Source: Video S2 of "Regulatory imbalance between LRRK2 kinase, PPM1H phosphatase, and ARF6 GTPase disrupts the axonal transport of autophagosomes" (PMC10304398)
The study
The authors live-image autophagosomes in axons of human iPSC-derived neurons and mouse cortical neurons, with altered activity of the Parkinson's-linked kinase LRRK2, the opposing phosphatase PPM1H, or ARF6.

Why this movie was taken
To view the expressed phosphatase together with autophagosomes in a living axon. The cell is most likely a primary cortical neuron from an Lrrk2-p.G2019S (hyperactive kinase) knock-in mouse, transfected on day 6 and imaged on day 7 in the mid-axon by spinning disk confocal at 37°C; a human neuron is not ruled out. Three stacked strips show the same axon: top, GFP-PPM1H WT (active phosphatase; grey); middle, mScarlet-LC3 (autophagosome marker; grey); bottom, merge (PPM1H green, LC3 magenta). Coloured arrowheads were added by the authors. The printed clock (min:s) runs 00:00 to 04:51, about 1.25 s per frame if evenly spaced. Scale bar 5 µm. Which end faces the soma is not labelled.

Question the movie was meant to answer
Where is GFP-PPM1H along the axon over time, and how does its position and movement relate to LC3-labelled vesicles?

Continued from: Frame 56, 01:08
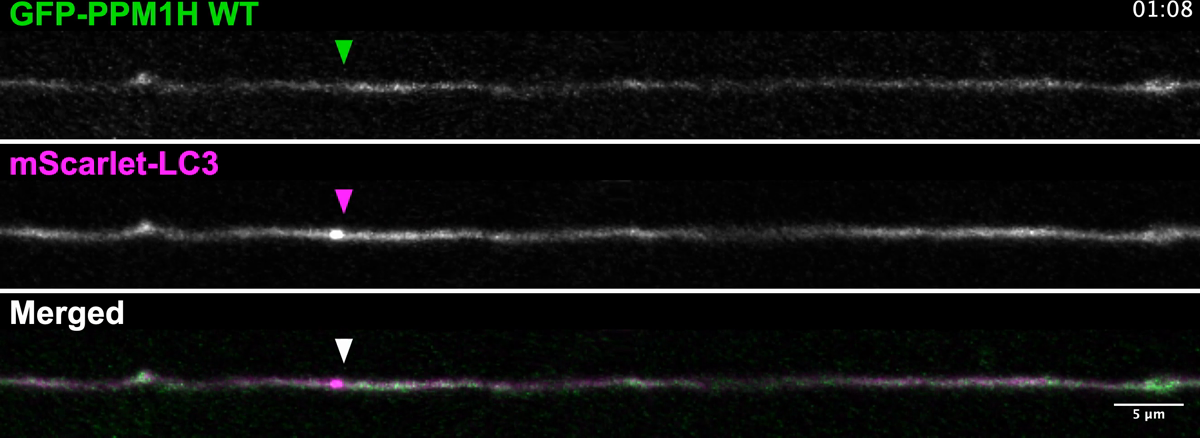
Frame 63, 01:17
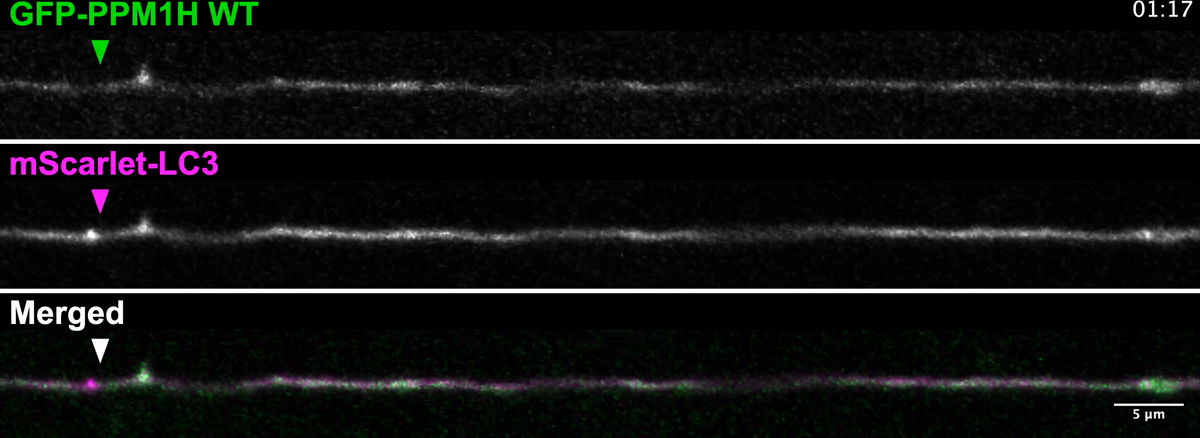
The second autophagosome travels about 18 µm the same way, passes the side protrusion and ends nearly 4 µm beyond it, but in uneven bursts. It slows from roughly 3 to 1 µm/s by 01:12, averages nearly 3 µm/s up to the protrusion, slows to about 0.6 µm/s just past it, then regains nearly 2 µm/s. With no reversal visible, one motor type, probably dynein, seems to lose and recover grip. The protrusion may add local resistance, although the first vesicle crossed it without stopping.

PPM1H is weaker on the vesicle here. It is raised roughly 1–1.5 µm behind LC3 up to 01:11, and only a faint rise lies about 0.4 µm behind at the slower 01:12; around 01:13–01:15 it cannot be told from the shaft or from the strong PPM1H at the protrusion. That protrusion signal stays there as LC3 leaves, so it is resident. Beyond it a faint PPM1H rise again trails the vesicle. Carriage remains likely from the preceding run, with the amount on the vesicle small, lower now, or dimmed by focus.

A small LC3 spot at the starting end's resident PPM1H patch may be a third autophagosome.

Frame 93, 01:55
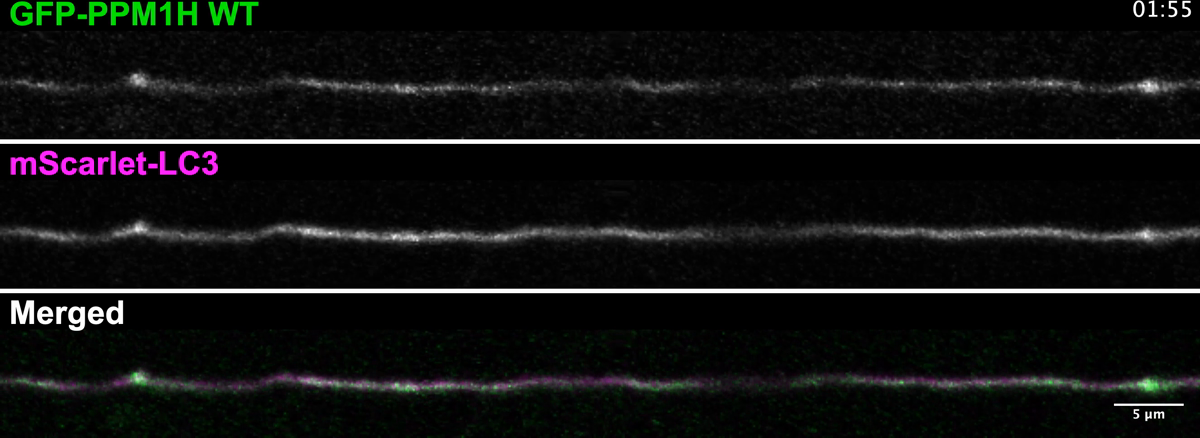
The second autophagosome has finished crossing this segment: it reaches the exit edge at 01:22 and is gone by 01:23. With both bright runners gone, the axon has a lull in obvious long-range export, but traffic has not stopped. A dim, broad LC3 rise drifts the same way at about 0.8 µm/s and can be followed to about 01:40, some 36 µm from the starting-end patch where its path begins near 00:56. It carries no distinct PPM1H peak. It may be a small or weakly LC3-labelled vesicle, or a slowly travelling swelling of the shaft.

At the starting end, LC3 stays on the resident PPM1H patch for the whole 38 s. PPM1H tightens there from a broad patch into a compact spot, both signals strengthen toward 01:42–01:48, then LC3 weakens. The possible third vesicle has therefore not joined the traffic. It may be a parked autophagosome carrying PPM1H, but a small swelling or stationary organelle holding both proteins would look similar, and focus may contribute to the brightening.

Another LC3 spot shows near the exit edge at 01:38, lies about 7 µm beyond the side protrusion by 01:39–01:44, and is then lost, with only slightly raised PPM1H. If these are one vesicle, it stepped inward by about 2.5 µm against the main traffic and then left or went out of focus; the link is a guess.

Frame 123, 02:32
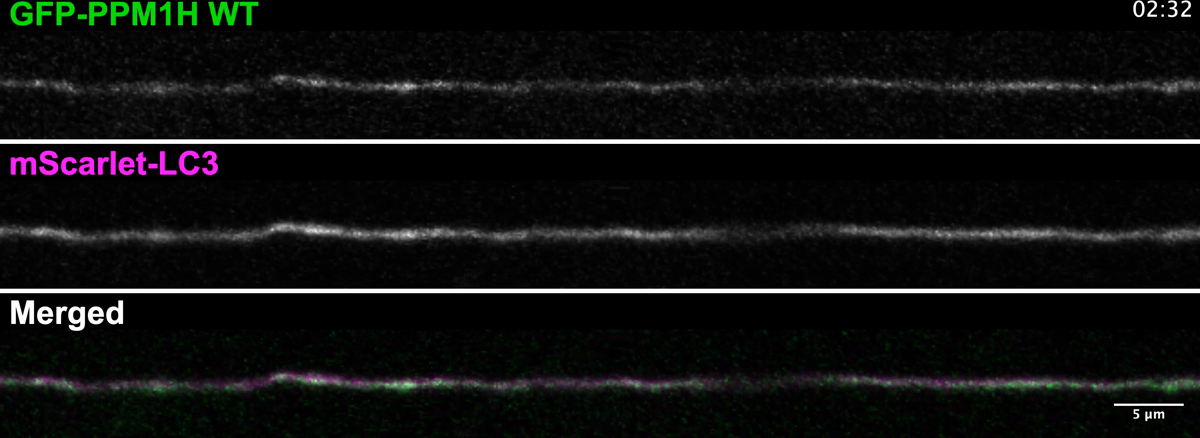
No bright autophagosome is seen crossing this segment, so the lull in obvious export continues while two resident deposits of protein disperse. The side protrusion keeps both PPM1H and LC3 until about 02:10, then collapses within two or three seconds, leaving only a faint rise of both proteins about 1 µm toward the starting end, which weakens but is still there at 02:32. Because both proteins go together and so quickly, the protrusion has probably retracted into the shaft and released its shared cytoplasm, although part of it tilting out of focus could look similar.

At almost the same time the patch at the starting end moves about 1.3–1.8 µm opposite to the earlier runs between 02:10 and 02:21, far slower than they moved. Its LC3 sinks toward shaft level by about 02:15, and PPM1H stays concentrated until 02:26 before spreading out. That behaviour fits a small swelling being remodelled better than the parked autophagosome suggested earlier, and the slow creep is not convincing evidence of a kinesin-driven reversal.

In the last second or so another LC3 spot reaches the starting edge, so supply may be resuming.

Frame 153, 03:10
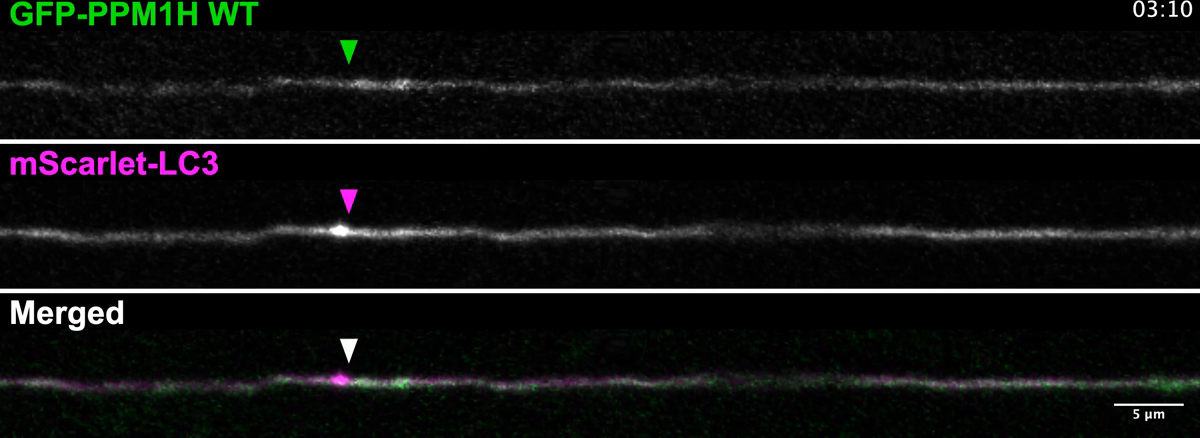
Export resumes: another autophagosome travels from the same end and in the same direction as the earlier two, so the lull was a gap in supply rather than a failed transport track. Its compact LC3 spot is at the starting edge by 02:33, clears the patch there by about 02:38, and covers a further 55 µm by 03:10. Its average speed rises from about 1.3 to 2.1 µm/s, then falls to about 1.5 µm/s. It nearly stops for about a second at 02:43 and slows to 0.5 µm/s near 03:03, within about 0.5 µm of the place where both earlier vesicles hesitated. It shows no reversal, as expected if one motor type, probably dynein, dominates.

PPM1H follows it almost without interruption from 02:38 to 03:10, trailing by about 1–2 µm in fast steps and by only 0.4 µm at the slow point near 03:03, before passing PPM1H already concentrated in the shaft. A gap that tracks speed over more than 50 µm is strong support for carriage on this vesicle too.

A faint PPM1H spot without clear LC3 moves about 9 µm the opposite way between 02:45 and 02:53, so some PPM1H may also ride outbound carriers.

PPM1H gathers again at the starting end after the vesicle leaves, at lower contrast than before.

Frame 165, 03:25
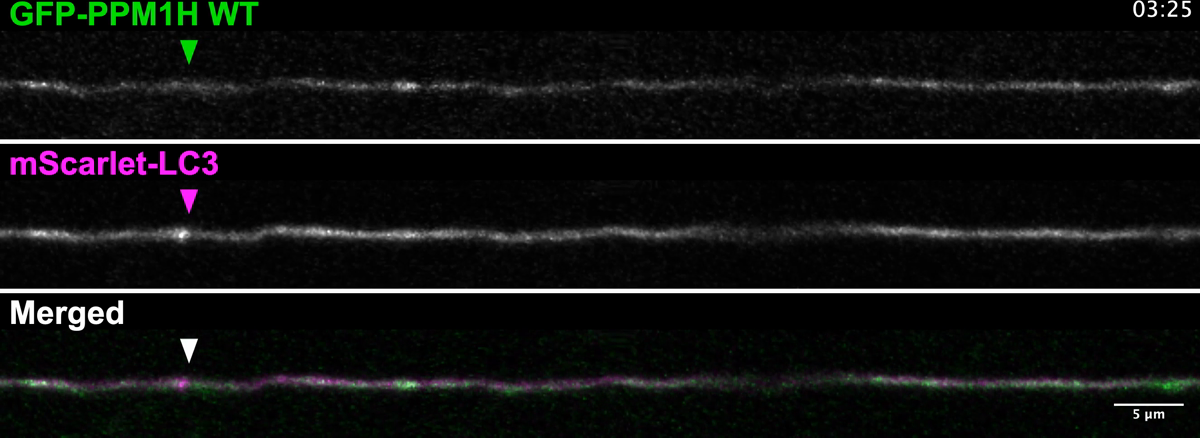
The third autophagosome nearly stalls, creeps, then breaks free, always in the same direction, so its probably dynein-led drive slips and recovers without a visible kinesin-driven reversal. It covers about 11 µm in 15 s. After running at 2 µm/s it almost halts from 03:12 to 03:15, creeps at about 0.4 µm/s to 03:20, jumps about 4 µm by 03:22, then slows to about 0.7 µm/s. The slow phase lies where the axon bends, some 8–10 µm before the site of the former side protrusion, so local geometry may add resistance; this is a guess.

PPM1H passes the slow-speed test again: a spot coincides with LC3 at 03:17 and lies about 0.5 µm behind at 03:20, strengthening carriage on this vesicle. The bright PPM1H patch in the shaft nearly 10 µm behind stays put, so it is resident.

After the jump both signals dim together, yet a fainter PPM1H peak still trails LC3. Dimming of both at once is best explained by the vesicle leaving focus, although loss of some of either protein cannot be excluded.

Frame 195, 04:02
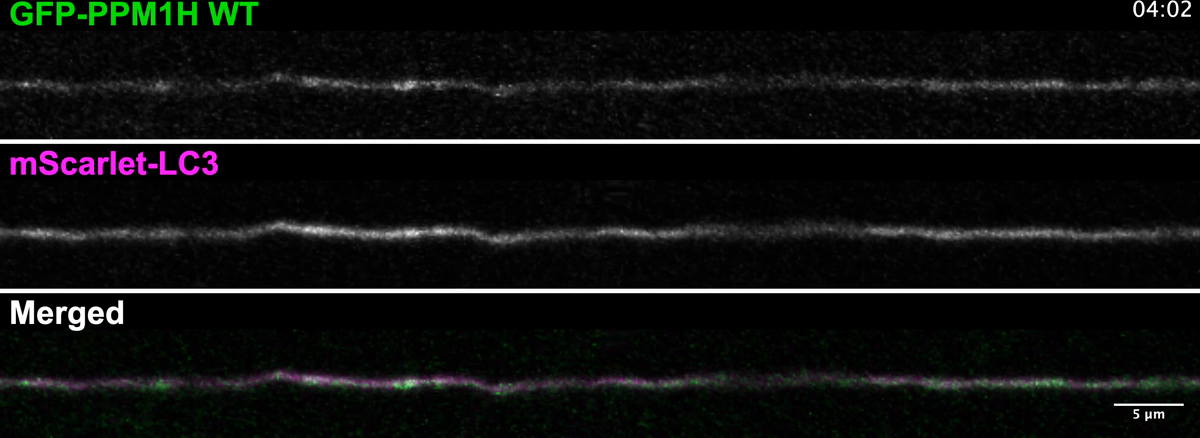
The third autophagosome leaves the segment in its original direction, completing a one-way crossing and leaving another lull in export. It moves fairly steadily at about 0.6 µm/s from 03:25 to 03:43, reaches the exit edge by 03:47 and is gone by 03:50. This pace is well below the 2–4 µm/s of earlier runs, so its probably dynein-led drive still wins, perhaps against drag or partial opposition, with no visible reversal.

LC3 recovers from a dim spot near 03:27 to a bright one by 03:33, so defocus, not LC3 loss, best explains the earlier dimming. PPM1H behaves the same way: faint but present close behind LC3 while LC3 is dim and for a few seconds after, clearer from 03:34, and a compact spot coinciding with LC3 at 03:43. At this slow pace the two stay within about 0.8 µm. PPM1H therefore appears to ride this vesicle across the whole segment, with changes in brightness that may be focus or modest exchange with the shaft pool. The spot disappears with the vesicle, which argues against a resident patch.

The bright PPM1H patch in the middle of the shaft stays fixed as the vesicle draws away, while the starting-end deposit spreads again.

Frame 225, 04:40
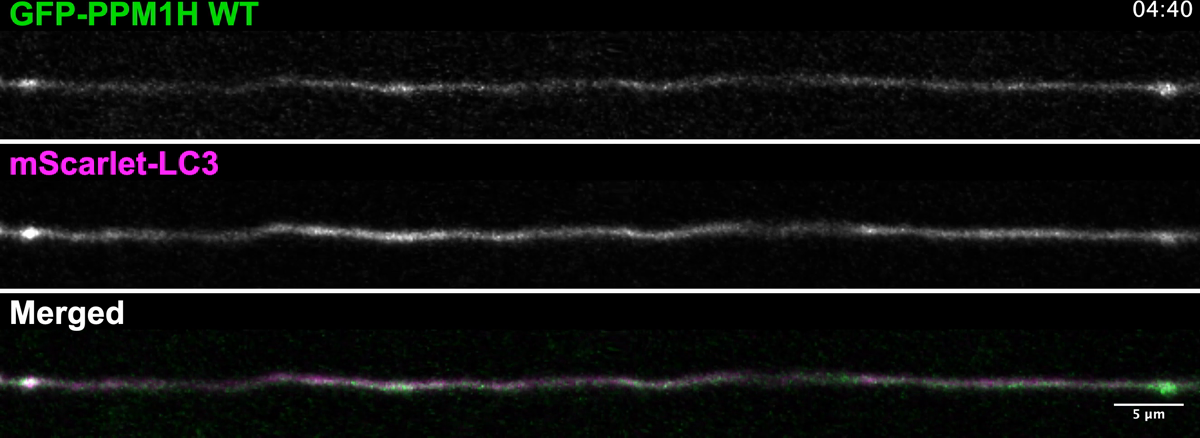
A fourth probable autophagosome enters from the exit end, where the earlier vesicles left, hesitates and parks. Its LC3 spot is at that edge by 04:05 and about 1.2 µm inside by 04:08, slips back to the edge by 04:12–04:15, comes in again, and from about 04:20 stays some 2 µm inside to 04:40. These are the clearest back-and-forth steps in the movie: if it is one vesicle, it moves both against and with the earlier traffic, as opposed kinesin and dynein might produce, though slack in the axon or a second vesicle at the edge could contribute. It may be the third vesicle returning or another one arriving; the view is too narrow to tell.

PPM1H comes in with it, and its offset changes side. It lies toward the exit while LC3 steps inward and toward the starting end when LC3 slips back at 04:12, each time where the vesicle had just been. A delay between channels on a shared organelle would do this. Once parked, the two nearly coincide by 04:40, with some hazy PPM1H on the exit side.

A very faint LC3 rise also seems to run some 45 µm toward the starting end at nearly 3 µm/s between 04:11 and 04:27, which may be an outbound vesicle.

At the starting end PPM1H gathers again at its old site with only slightly raised LC3, probably a swelling or stationary organelle, showing that PPM1H also concentrates away from obvious autophagosomes.

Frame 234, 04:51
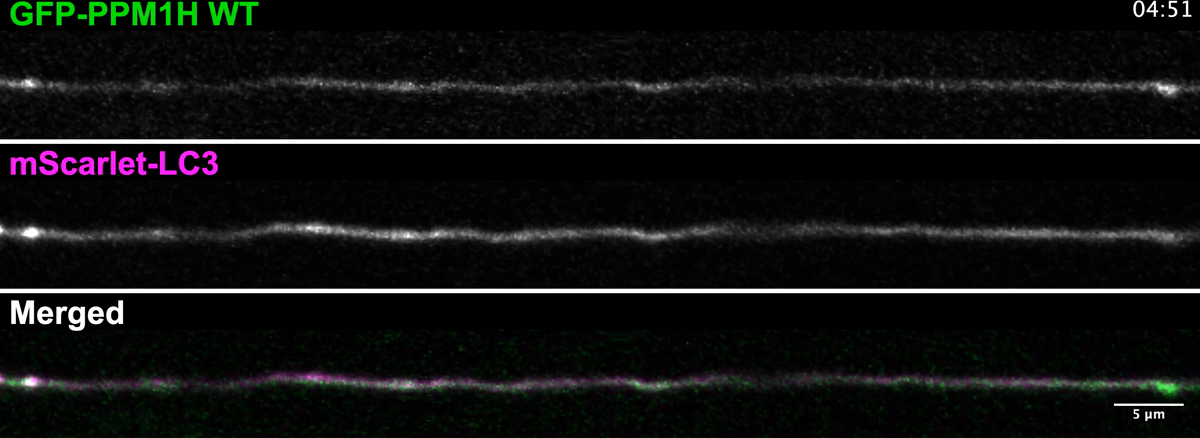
The fourth probable autophagosome stays parked just inside the exit end: its LC3 spot remains bright and compact without net movement for these 11 s. Since about 04:20 it has made no sustained run in either direction, so it is probably tethered, obstructed or held by balanced motors; the images cannot tell these apart. PPM1H stays on or within about 0.3 µm of it, varying between hazy and compact. With no movement, this interval tests proximity but not carriage. LC3 brightens at the very edge through these seconds and might be another vesicle arriving.

The PPM1H deposit at the starting end also holds its place with little LC3, supporting a resident swelling or organelle. Overall, PPM1H appears as a shaft-wide pool, in fixed deposits, and on moving autophagosomes, most convincingly the first and third. The three completed crossings fit dynein-led export with active PPM1H, but without an inactive-phosphatase comparison the movie cannot show that PPM1H causes it.

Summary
This axon moves autophagosomes mainly one way, probably by dynein toward the soma. The first ran, halted near 00:25, restarted, paused again near 00:56 and left just after 00:58. The second entered at 00:41, reached 3–4 µm/s and left by 01:23. A dim, slower LC3 rise followed the same way at about 0.8 µm/s until about 01:40. After a lull, a third bright vesicle entered at 02:33 and left by 03:50. Speeds changed independently and none of the three reversed clearly, so motor engagement or obstacles at each vesicle probably set the pace. The side protrusion collapsed within a few seconds near 02:10.

From 04:05 another LC3 vesicle came in at the exit end, stepped in, back and in again, and parked from about 04:20. PPM1H filled the shaft, formed fixed deposits and rode vesicles. Active PPM1H opposing Rab phosphorylation fits this transport; in other neurons, loss of PPM1H disrupts it (PMC12312394). The movie alone cannot show cause.

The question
The movie answers it fairly well. PPM1H is in a shaft-wide pool, in fixed deposits, and on moving LC3 vesicles. Behind all three crossing vesicles the PPM1H gap grows with speed, by about 0.6 µm for each µm/s, and closes at halts (00:25, 00:56, 03:17). That equals one constant delay of about 0.6 s, half the frame interval, as expected for shared cargo captured in sequential channels. The gap changes side when the last vesicle changes direction (04:05–04:20). PPM1H follows the first and third for nearly their whole paths; on the second it is fainter and sometimes lost in the shaft (01:13–01:15). The patch beside the second at 00:43 stays behind, so passing and carriage can be told apart. A tightly linked second carrier, or PPM1H on a fused endolysosome, remains possible, and without a GFP-only axon in this movie, enrichment over soluble protein is not measured.

The study's companion movie gives a comparison, one axon per condition: with active GFP-PPM1H vesicles cross without long stops, while with GFP alone or catalytically dead H153D (PMC6850886) several sit for tens of seconds to minutes.

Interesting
1. PPM1H repeatedly gathers at nearly the same starting-end site (00:58, 01:45, 04:51), spreading by 02:32, sometimes with LC3 and sometimes with little. It could be a swelling or stationary organelle that holds phosphatase; PPM1H is known to prefer highly curved membranes (PMC10622911). Recurrence is clear, identity unknown. Test with a soluble volume marker, Golgi-derived, lysosome and mitochondria markers, and photobleaching.

2. All three crossing vesicles slow or stop within about 0.7 µm of one place (00:22–00:26, 01:02–01:03, 03:03), where both proteins are slightly raised, yet elsewhere they change speed independently (at 00:50–00:56 one stops while the other accelerates). Some pauses may thus come from a local obstacle and others from each vesicle's motors. The shared place is measured; with three vesicles, coincidence is possible. Test by imaging mitochondria, microtubule ends and JIP4 with LC3, comparing active and inactive PPM1H.

3. A PPM1H-positive LC3 vesicle dithers and parks at the exit end after 04:05, and faint signals run the opposite way: PPM1H at 02:45–02:53 and LC3 at 04:11–04:27. This may be the kinesin-driven side of the traffic. The dithering is clear; the faint runs are near the detection limit, and whether any vesicle reversed is a guess. Test with a wider field, simultaneous two-channel capture and a lysosome marker.

